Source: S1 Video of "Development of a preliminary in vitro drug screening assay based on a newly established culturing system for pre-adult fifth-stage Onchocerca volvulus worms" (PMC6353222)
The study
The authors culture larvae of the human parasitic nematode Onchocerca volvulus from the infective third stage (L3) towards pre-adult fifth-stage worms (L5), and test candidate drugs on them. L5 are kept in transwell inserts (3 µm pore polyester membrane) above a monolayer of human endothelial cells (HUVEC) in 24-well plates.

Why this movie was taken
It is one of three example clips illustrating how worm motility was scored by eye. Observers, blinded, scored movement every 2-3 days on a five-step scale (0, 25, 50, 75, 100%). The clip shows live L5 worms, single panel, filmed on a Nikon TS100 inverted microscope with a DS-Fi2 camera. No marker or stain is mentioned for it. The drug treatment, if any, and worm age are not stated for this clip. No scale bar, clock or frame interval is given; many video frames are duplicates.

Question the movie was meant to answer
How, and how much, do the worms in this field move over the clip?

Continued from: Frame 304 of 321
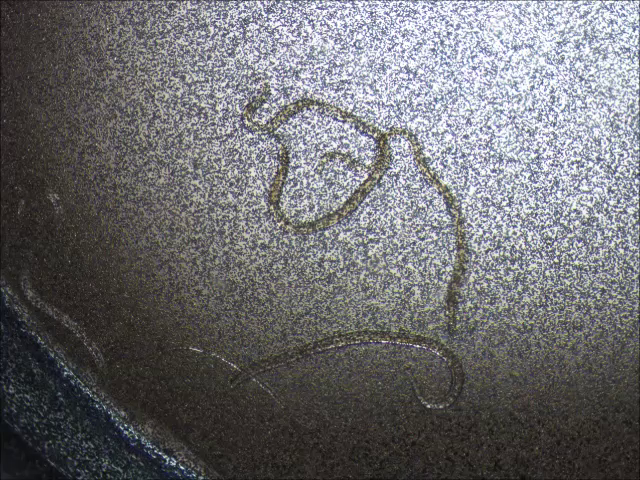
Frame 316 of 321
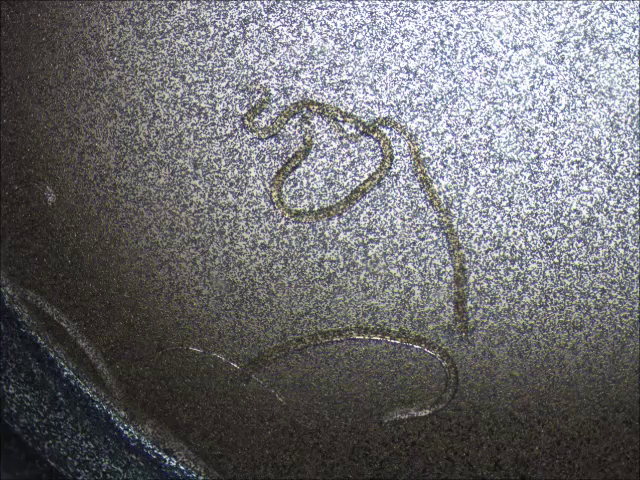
The thicker worm keeps tightening its ring, mainly at the wallward arm, so muscle on the inner side there is probably still shortening. Its tip leaves the base of the free arm's hook early, leaving a clear gap, then leans steadily inward until it meets or nearly meets the middle of that arm. The earlier contact was therefore temporary, while the free arm's hook hardly changes, so activity is again concentrated at one end.

The slim worm lifts its hooked upper end out of the ring's centre until it lies along the free arm. Its lower half meanwhile loses its bow and swings its end outward, consistent with local muscle relaxation. The bend at the crossing persists.

The lower worm opens its curled outer end progressively, most strongly late, reversing the long inward curl; its opposite end draws back slightly along the bright thread. The blurred worm shifts along the wall and re-arches, with its far hook still partly out of focus. All the worms remain motile, with little net travel.

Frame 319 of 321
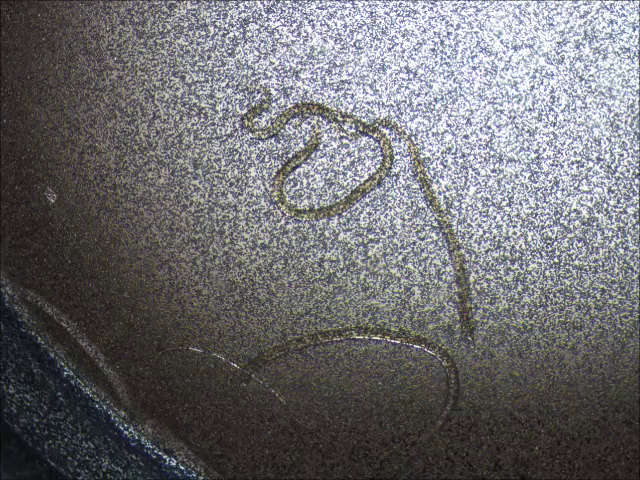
The thicker worm curls the outer part of its wallward arm further inward, so inner-side muscle there is probably still shortening. The ring does not close, however: the tip slips slightly down and away from the free arm, leaving a small gap, so this near-contact was also brief. The free arm, its hook and the crossing hardly change, and activity stays concentrated at one end.

The slim worm swings its lower half a little farther outward and its end reaches lower, continuing the relaxation of its earlier bow. The lower worm opens its outer hook further until that end points away from the arch, again consistent with inner-side muscle letting go. Its tip fades, probably out of focus, so the full opening is uncertain. The blurred worm extends its near-wall segment along the wall while its far hook mostly fades.

As the clip nears its end, all four worms still move, but mostly by local bending, with little net travel. That argues against paralysis, though without a time scale it gives no rate.

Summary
Pre-adult *Onchocerca* worms move by bending a pressurised, cuticle-bound body with longitudinal muscle. In other nematodes, motor neurons excite one side while inhibiting the other (PMC7986531). All four worms bent repeatedly here.

The thicker of the two crossing worms was the most active. It coiled its free arm, released the coil by frame 95 (while the plate itself was moving), re-hooked and released by 134, coiled again by 191, then unbent in sequence by 227. It reversed curvature around 262 and curled into a nearly closed ring by 304. Its slimmer partner alternated straightening (149, 242) with bending (191, 289).

The lower worm mostly curled and uncurled one end, while its other end stayed across an inert-looking thread. The worm by the wall bent and tilted in and out of focus.

The crossing persisted throughout but ended about eight body widths from its starting place, roughly a quarter of the thicker worm's length, with most of that travel after frame 227. The thicker worm also left the wall region. "Little net travel" therefore holds for most intervals, not for its whole path.

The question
The movie answers how the worms move clearly, and how much only partly. They bend and release different body segments, with frequent reversals (frames 62, 95, 134, 191, 262–304). I saw no unambiguous travelling wave. The free arm's hook (about 113–128) and the wallward arm's final bend (280–319) grow nearly in place, a few body widths behind the tip; the sequential unbending by 227 comes closest to a wave. Movement slackens (38–53) but never stops. All four worms move, so paralysis is unlikely, but activity is uneven: the thicker worm is strongest, and the lower worm moves mainly at one end.

In a later study using this culture method, 100% meant constant coiling, 75% slower coiling, and 50% slow and intermittent movement (PMC7365463). In steady-camera stretches, more of the field changes per new picture here (about 3.6%) than in the companion clips labelled 50% (2.0%) and 0% (0.35%), though worm numbers and fields differ. Repeated coiling and steady activity therefore fit a score above 50%, but I cannot choose between 75 and 100%. Without a time scale, and with possible skips (244, 256, 277, 280), true rates cannot be measured, and no drug effect can be inferred.

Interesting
1. The thicker worm bends neighbouring segments in opposite directions and coils the same arm repeatedly (95–191, 289). Its clearest bends grow in place instead of travelling. This could reflect local motor circuits or mechanical constraint by its neighbour. The pattern is clear; the cause is uncertain. Tracking curvature along isolated worms at a known frame rate would separate these.

2. The lower worm keeps one end on or across the bright thread throughout (1–319). Half of the thread stays fixed to the membrane, while the tail beyond the worm is drawn in (32–62) and later swings straight (134–173). This fits a passive strand, perhaps cast cuticle, dragged by contact or stuck to the worm. I am fairly confident it is inert, but not that it is attached. Gentle separation, higher magnification and cuticle staining would test this.

3. The thick and slim worms stay crossed although they can slide past each other (244–256). This could be passive tangling, attraction or contact-seeking. The slim worm is about half as wide as its partner toward its thin end but nearly as wide toward the other, so the contrast is partly taper and a weak clue to sex or growth. Sexing them, and comparing contact times in same-sex, mixed and immobilised pairs, would help.

